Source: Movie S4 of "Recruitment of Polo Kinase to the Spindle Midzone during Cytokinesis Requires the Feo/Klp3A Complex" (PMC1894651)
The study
The authors film GFP-tagged Polo kinase in dividing Drosophila S2 tissue culture cells (DMEL strain), and use RNA interference against kinesins and other microtubule-associated proteins to test what each contributes to Polo's localization during cytokinesis.

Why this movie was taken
It is one of a set of RNAi conditions filmed alongside untreated control cells. Cells stably expressing Polo::GFP were treated for 72 hours with dsRNA against Feo (Fascetto), a microtubule-associated protein and the fly counterpart of mammalian PRC1, then filmed from prometaphase. Single greyscale panel: the signal is Polo::GFP, showing where the kinase is; DNA and microtubules are not separately labelled. Spinning disk confocal, 100x lens, 25°C; each frame is a maximum intensity projection of 10 sections 1 µm apart, taken every 30 s. The file has 54 frames, so about 26 min if each frame is one time point. No clock or scale bar is visible in the frames supplied.

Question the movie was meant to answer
Where is Polo::GFP as a cell treated with feo dsRNA goes through division, and how does its distribution change over time?

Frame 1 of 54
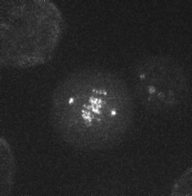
The central cell is in prometaphase and has placed most of its Polo kinase at the spindle poles and the chromosomes. Two compact Polo::GFP spots on opposite sides are almost certainly the centrosomes, where Polo promotes pericentriolar maturation and microtubule nucleation. Between them, the many paired or clustered dots fit kinetochores, where Polo supports microtubule attachment and checkpoint signalling. These dots form a broad, irregular group, with one short row set apart, so the chromosomes are not yet aligned in a tight plate. A dim haze of Polo::GFP fills the rounded cytoplasm as a soluble pool.

Polo finds its sites through its polo-box domain, which binds phosphorylated docking proteins, so its location changes as those partners change. In normal anaphase, Polo leaves kinetochores and gathers on the central spindle, the overlapping antiparallel microtubules between the separating chromosomes, where it helps drive cytokinesis. Feo bundles those overlaps, and its mammalian counterpart PRC1 can dock Plk1 directly. The test is therefore whether Polo can still reach the midzone without Feo. Depletion itself is not visible here, and two opposed poles with loaded kinetochores suggest early Polo recruitment does not need much Feo. The neighbouring cells, lacking this pattern, are probably not in mitosis.

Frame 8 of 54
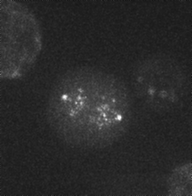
The cell has passed from prometaphase into anaphase within about 3.5 minutes. Its kinetochores first lost much of their Polo while the outlying row faded and dispersed, leaving a looser group of dots midway between the poles. In the last minute this group split into two sets, each now near a centrosome. The abrupt, bidirectional split fits APC/C activation, with separase cleaving cohesin and kinetochore microtubules pulling the sisters poleward. The poles are about a third farther apart, with the largest step coming as the sisters separated, so the spindle is also elongating.

The centrosomes stay bright, so bleaching alone does not explain the kinetochore dimming. Polo's docking sites there probably declined as microtubules attached and checkpoint signalling was silenced, though some Polo still rides on the separating kinetochores. Between the two sets there is only diffuse haze and no Polo band, but anaphase is too young to blame Feo loss. The cell is still round, without a furrow.

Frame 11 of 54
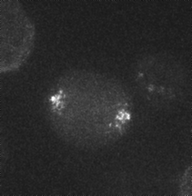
The cell has completed most of anaphase in 90 seconds. The kinetochores, still carrying Polo, have closed in on the centrosomes until the two nearly merge at each pole (anaphase A), while the spindle has lengthened by about a third (anaphase B). Pole separation was fastest in the first minute and then slowed. A faint patch trailing one set drew closer to it, probably a late kinetochore catching up. The polar clusters look brighter, but crowding of labelled kinetochores could account for that without new Polo recruitment.

The space between the sets holds only diffuse Polo::GFP, with no midzone band. In an untreated control cell from the same study, the first equatorial Polo spots appear about 1.5 minutes after the sisters part and become a bright row half a minute later. A normal band would therefore only just be due here, so its absence fits loss of a Feo-dependent docking site or of the bundled overlaps, but does not yet show it. Chromosome segregation evidently did not require visible midzone Polo. The cell is slightly elongated, without a clear furrow.

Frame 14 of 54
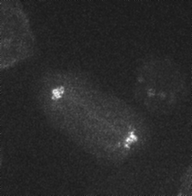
The cell is now elongating along its spindle axis, going from nearly round to an oblong with flattened sides in 90 seconds, while the centrosome-kinetochore clusters move steadily apart by roughly another quarter. Microtubule sliding, pulling on astral microtubules and reshaping of the cortex could all contribute. The narrowing sides suggest actomyosin is contracting broadly around the equator while the poles relax, but no focused furrow is visible yet. The axis has also swung, turning the whole cell with it.

Polo stays in the polar clusters, which have tightened, probably as the last kinetochores gather at the poles; one faint straggler remains. Between the poles the signal stays close to the cytoplasmic level; a very weak streak may run there, but no midzone band has formed. In an untreated control cell from the same study, Polo is already an intense equatorial band 2 minutes after the sisters part. Here, 3 minutes after parting, that band is overdue. This strengthens the case that early, focused recruitment of Polo to the midzone needs Feo, although weaker or later binding remains possible.

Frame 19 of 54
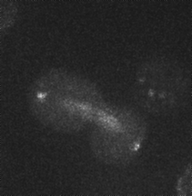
The cell has begun cytokinesis while Polo leaves the chromosomes and appears on the spindle between them. The polar clusters shrank to small spots, probably mostly centrosomes; falling Cdk1 activity and phosphatases may be erasing the kinetochore docking sites. From about frame 17, Polo::GFP rose along the interpolar region. It is not a tight midzone band: Polo forms a long, diffuse streak, with two lobes flanking a dimmer centre near the furrow plane by frame 18, while the neck is still wide.

Two separate binding modes would explain this. In D-Mel cells, the microtubule-associated protein Map205 binds Polo along microtubules once PP2A-Tws dephosphorylates it at mitotic exit, a site distinct from the midbody core [PMC11682627]. An untreated control cell also gains flanking signal about 3 to 4 minutes after the sisters part, on either side of its bright band. The streak here, 4 to 5 minutes after parting, is therefore probably that ordinary flanking pool without the core band, rather than a delayed midzone band.

The furrow started by frame 16 and ingresses mainly from one side, apparently bowing the microtubules toward the other. Focused midzone Polo is therefore not needed to start furrowing. The poles separated by roughly another quarter, mostly in the first minute, then slowed.

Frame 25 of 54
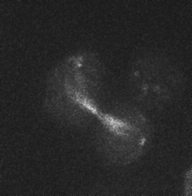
The cell has nearly closed its furrow within 3 minutes, with the neck pinching from both sides and gathering the interpolar microtubules into a thin bundle. Polo::GFP brightens and sharpens along this bundle. Squeezing microtubules together accounts for much of that, because the peaks rise more than the total signal; the slightly fading cytoplasmic pool may also reflect some new binding. The furrow therefore ingresses deeply without a focused Polo band.

The dim centre has become a distinct narrow gap at the furrow plane, just where antiparallel overlaps should carry the most Polo. Because this is live GFP, antibody exclusion cannot explain it, and since the centre was dim before the neck narrowed, squeezing alone cannot either. Polo is probably on the microtubules flanking the site where Feo would normally concentrate it. The overlaps are not labelled here, but in another feo dsRNA cell from the same study, Pav::GFP still gathers in a compact equatorial band, so some equatorial organization can survive the treatment. The gap is less clear in the last frame as the bundle tightens.

The poles stopped separating and drew slightly closer. One centrosome swung around its daughter, bending the spindle, and its Polo spot dimmed and splayed. This could be early dispersal of pericentriolar material or a change in the centrosome's orientation.

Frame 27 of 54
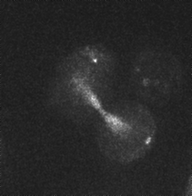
The nearly closed furrow is holding the interpolar microtubules in a thin strand, and Polo still fails to hold a compact midbody-like focus. Polo::GFP stays in two broad lobes, one in each daughter, joined through the neck by a much dimmer thread. In frame 26, a tiny spot stands out in the neck between two dips, but half a minute later only the dim thread is resolved. Polo can therefore reach the furrow plane, though only as a small, unsteady amount. Few microtubules fit through so narrow a neck, which adds to the dimness, but Polo still shows none of the enrichment expected at Feo-bundled overlaps.

The lobes now end more clearly short of the centrosomes, as the faint signal leading toward one pole weakens. Pole-proximal microtubules may be disassembling, or Polo may be leaving them. Both centrosomal spots look brighter and more compact, so the dimming and splaying of one of them was short-lived and more likely a change of position or orientation than dispersal. That centrosome keeps swinging around its daughter while the poles stay about equally far apart, so the spindle is reorienting rather than elongating.

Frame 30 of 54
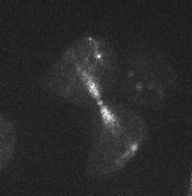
The furrow is compacting the interpolar microtubules at the neck, and a tiny Polo::GFP dot has returned there, now lasting from frame to frame between two dimmer breaks that separate it from the lobes. It was set apart on one side first, then on both. The dot could be a small midbody-like accumulation on residual overlaps or just Polo left on a few trapped microtubules. Either way, it is minor: most Polo stays in the flanking lobes, which have narrowed and brightened as their pole-facing ends draw in. Their total signal does not rise, so bundling and loss of outlying signal explain the brightening better than new recruitment.

Polo also extends from one centrosome in a streak along the daughter's edge, and from the other in a thin, intermittent thread to a peripheral dot. These are probably astral microtubules, suggesting that Polo binding without Feo is not restricted to the midzone; an untreated control cell also shows Polo strands radiating from its centrosomes during cytokinesis. The poles keep their separation while the bundle straightens and the whole cell turns, so the spindle is still not elongating.

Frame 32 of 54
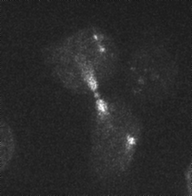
Polo on the interpolar microtubules is drawing back from the poles toward the neck. Both Polo::GFP lobes have lost much of their faint pole-facing tails, and the brightest parts lie closer together across the furrow. The lobe in the daughter whose streak runs along the cell edge changed most, from a long taper to a short, dense plug. Loss of pole-proximal microtubules and compaction of those remaining near the furrow could explain this, as could release of Polo, since the bundle's total signal has fallen by about a quarter. The neck dot persists but stays dimmer than the lobes, so Polo is not concentrating at the midbody site.

In that same daughter, the centrosome has roughly doubled its Polo signal as its streak faded. Compaction alone would not do that, so Polo is probably accumulating there, perhaps with astral microtubules being gathered in or reorienting. An untreated control cell also loads extra Polo onto its centrosomes late in cytokinesis, so this looks like normal behaviour that does not need Feo. In the other daughter, the peripheral dot has moved closer to the centrosome and, after dimming briefly, nearly matches it. A separated centriole is therefore a plausible alternative to a dot at the end of a microtubule, though one marker cannot decide. Pole spacing barely changed.

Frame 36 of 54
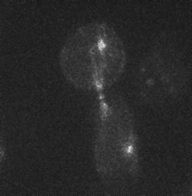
The cell is letting go of Polo on the microtubules flanking the furrow while its centrosomes gain it. Over 2 minutes both lobes dim and thin steadily, most by the last frame, losing nearly half of the bundle's signal. The rounding daughter's centrosome roughly triples over the same time, so bleaching is not the cause. Polo may move between these pools or exchange through the cytoplasm; this movie cannot trace it. The interpolar microtubules may be disassembling, or Polo may be unbinding; APC/C-driven destruction, known for mammalian Plk1, could lower the total but would not explain the centrosomal rise. The neck dot persists and now stands out more against the lobes, but only because they fade. Polo is therefore not moving from the lobes into a midbody, and the brightest parts have stopped approaching each other.

In the daughter with two dots, they close and merge between frames 34 and 35 into one bright, compact spot. This could be separated centrioles or centrosome fragments coming together, though overlap in projection is possible. Faint strands link this spot to the lobe. That daughter rounds up while its sister stays elongated, the centrosomes move about a tenth farther apart, and the neck has not visibly reopened.

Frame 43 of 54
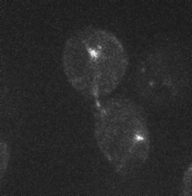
The daughters are dismantling their interpolar microtubule arrays, or Polo is leaving them, while the intercellular bridge stays closed. Over about 3.5 minutes, both Polo::GFP lobes fade to weak wisps. The neck dot outlasts them and becomes the brightest point on the bridge, ending as a short streak. It varies between frames without a steady rise, so this fits a remnant on trapped microtubules better than late recruitment into a midbody. An untreated control cell at a comparable time after anaphase onset still has a bright bridge with strong flanks, so this early loss may be a consequence of Feo depletion, perhaps because the bridge microtubules are less stable.

The centrosomes still hold strong Polo::GFP, so its loss from the bridge is selective. In the rounder daughter, the merged spot separates again before drawing together with a small satellite, so the two had not joined for good; loosely linked centrioles or centrosome fragments remain plausible. A fine strand joining that centrosome to the neck sharpens around frame 39, then fades, consistent with bundling followed by disassembly. The other daughter shortens and widens, and the centrosomes move about a tenth closer together, probably as the cortex relaxes and the spindle loses its mechanical support.

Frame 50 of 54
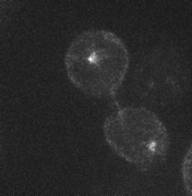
The daughters are losing the last Polo from their bridge, leaving no lasting midbody pool. The neck dot sharpens briefly at frame 44, then fades over the next minute or so into a faint thread. Trapped microtubules may be disassembling, or Polo may be unbinding. In an untreated control cell the bridge is still bright this long after anaphase onset. The bridge persists without visible abscission, even as the daughters draw apart, the more elongated one becomes rounder, and their centrosomes regain the separation lost earlier.

In that daughter, the compact centrosomal Polo loosens by frame 47 into a dimmer cluster of small dots, which could be mitotic pericentriolar material breaking up. Its sister's centrosome spreads too, but ends compact and bright, so this is not synchronous. Both daughters also show a clearer rim of Polo::GFP, resembling the apparently non-mitotic neighbour. This may reflect cortical association, peripheral cytoplasm, or Polo on microtubules under the cortex: Map205 holds Polo on microtubules in interphase D-Mel cells [PMC11682627]. It suggests a return toward interphase.

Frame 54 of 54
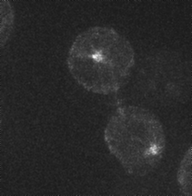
Both daughters now hold centrosomal Polo as loose clusters rather than compact spots. The rounder daughter's centrosome spreads during the first minute into a granular patch with short projections, much as its sister's did earlier, and recondenses slightly at the end. Pericentriolar material may be fragmenting as mitotic phosphorylation falls, but the centrosomes do not lose Polo: their combined signal is steady or slightly higher, and the sister's has recovered. Faint strands radiate from both clusters around frame 53, reaching the cortex in the rounder daughter, and probably mark Polo on astral microtubules. An untreated control cell ends with similar enlarged, radiating centrosomes, so Polo held on or near the aster is as likely as breakdown, and does not depend on Feo.

The bridge's Polo thread persists through frame 52, then becomes barely traceable, leaving a weak patch where it enters the other daughter. The daughters stay about the same distance apart, so loss of this marker does not show abscission.

In this one cell, then, Polo reached kinetochores, centrosomes and interpolar microtubules after feo RNAi, but never formed a compact midzone band or a lasting midbody focus. Furrowing still went nearly to completion, whereas abscission remains untested.

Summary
Polo docks on phosphorylated partners through its polo-box domain, so its location follows the changing state of the spindle. At the start, this cell held Polo at two centrosomes and on unaligned kinetochores. Kinetochore Polo dimmed before the sister chromatids separated at about 3 min, and the remainder rode poleward until about 6.5 min. From about 8 min, Polo spread along the interpolar microtubules, probably as falling Cdk1 activity and phosphatases changed its docking sites. Furrowing began by 7.5 min and was nearly complete by 12 min, squeezing these microtubules into a thin bundle with two Polo lobes flanking a dim centre. A small neck dot flickered at 12.5 min and was distinct from 14 min. The lobes shrank from about 14.5 min while both centrosomes gained Polo, two- to threefold or more by 17.5 min, and the dot dispersed into a faint thread after 21.5 min. By 26.5 min the daughters had rounded and kept Polo mainly at loosened centrosomes. Continued pole separation and deep furrowing show that neither needed a compact midzone Polo band in this cell; abscission could not be judged.

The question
After feo dsRNA, Polo::GFP goes to centrosomes and kinetochores (frame 1), travels poleward with the chromosomes (frames 8–14), then spreads along interpolar microtubules (frames 17–27). It never forms a compact midzone band: it lies in broad lobes on either side of the furrow plane (from frame 18), with only a small, temporary neck dot (frames 26 and 28–44). The late signal is mainly centrosomal (frames 45–54). An untreated control cell from the same study forms a bright equatorial band about 2 min after the sisters part, adds flanking signal later, and keeps a bright bridge for over 20 min; the feo cell has the flanks without the band, and loses them early. The movie answers where Polo goes clearly for this cell, but only partly shows Feo's role. There is one treated cell, no knockdown check here, and no tubulin label, so a lost docking site cannot be told from disorganized overlaps. Another feo dsRNA cell still gathers Pav::GFP in a compact equatorial band, which argues against complete loss of equatorial organization.

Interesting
1. The dim centre between the Polo lobes appears by frame 18, before the neck is narrow, so it is not just a shortage of microtubules in a tight neck. It suggests two Polo pools: a core pool missing here, and a flanking pool, probably held by Map205, which binds Polo along microtubules at mitotic exit in D-Mel cells [PMC11682627]. The pattern is clear, but the partner is a guess. Filming Polo with tubulin and a plus-end marker after feo RNAi, with and without Map205 RNAi, would test it.

2. One daughter's centrosomal Polo appears as two dots that merge (frames 34–35) and separate again by frame 38, while its signal roughly triples. This could be early centriole disengagement, which Polo promotes in other systems, or fragmenting pericentriolar material. Confidence is low to moderate, because projection can fake merging; the late gain in centrosomal Polo is also seen in the control. Centriole and pericentriolar markers in 3D, with controls, would test it.

3. Both daughters gain a clearer rim of Polo::GFP (frames 38–54), also present in neighbours that are probably not mitotic, here and in the control movies. Polo might associate with the cortex or with microtubules beneath it at mitotic exit, or cytoplasm may simply be confined around reforming nuclei. Confidence in cortical binding is low. Co-imaging membrane, tubulin and nuclear-envelope markers in single sections, alongside free GFP, would distinguish them.

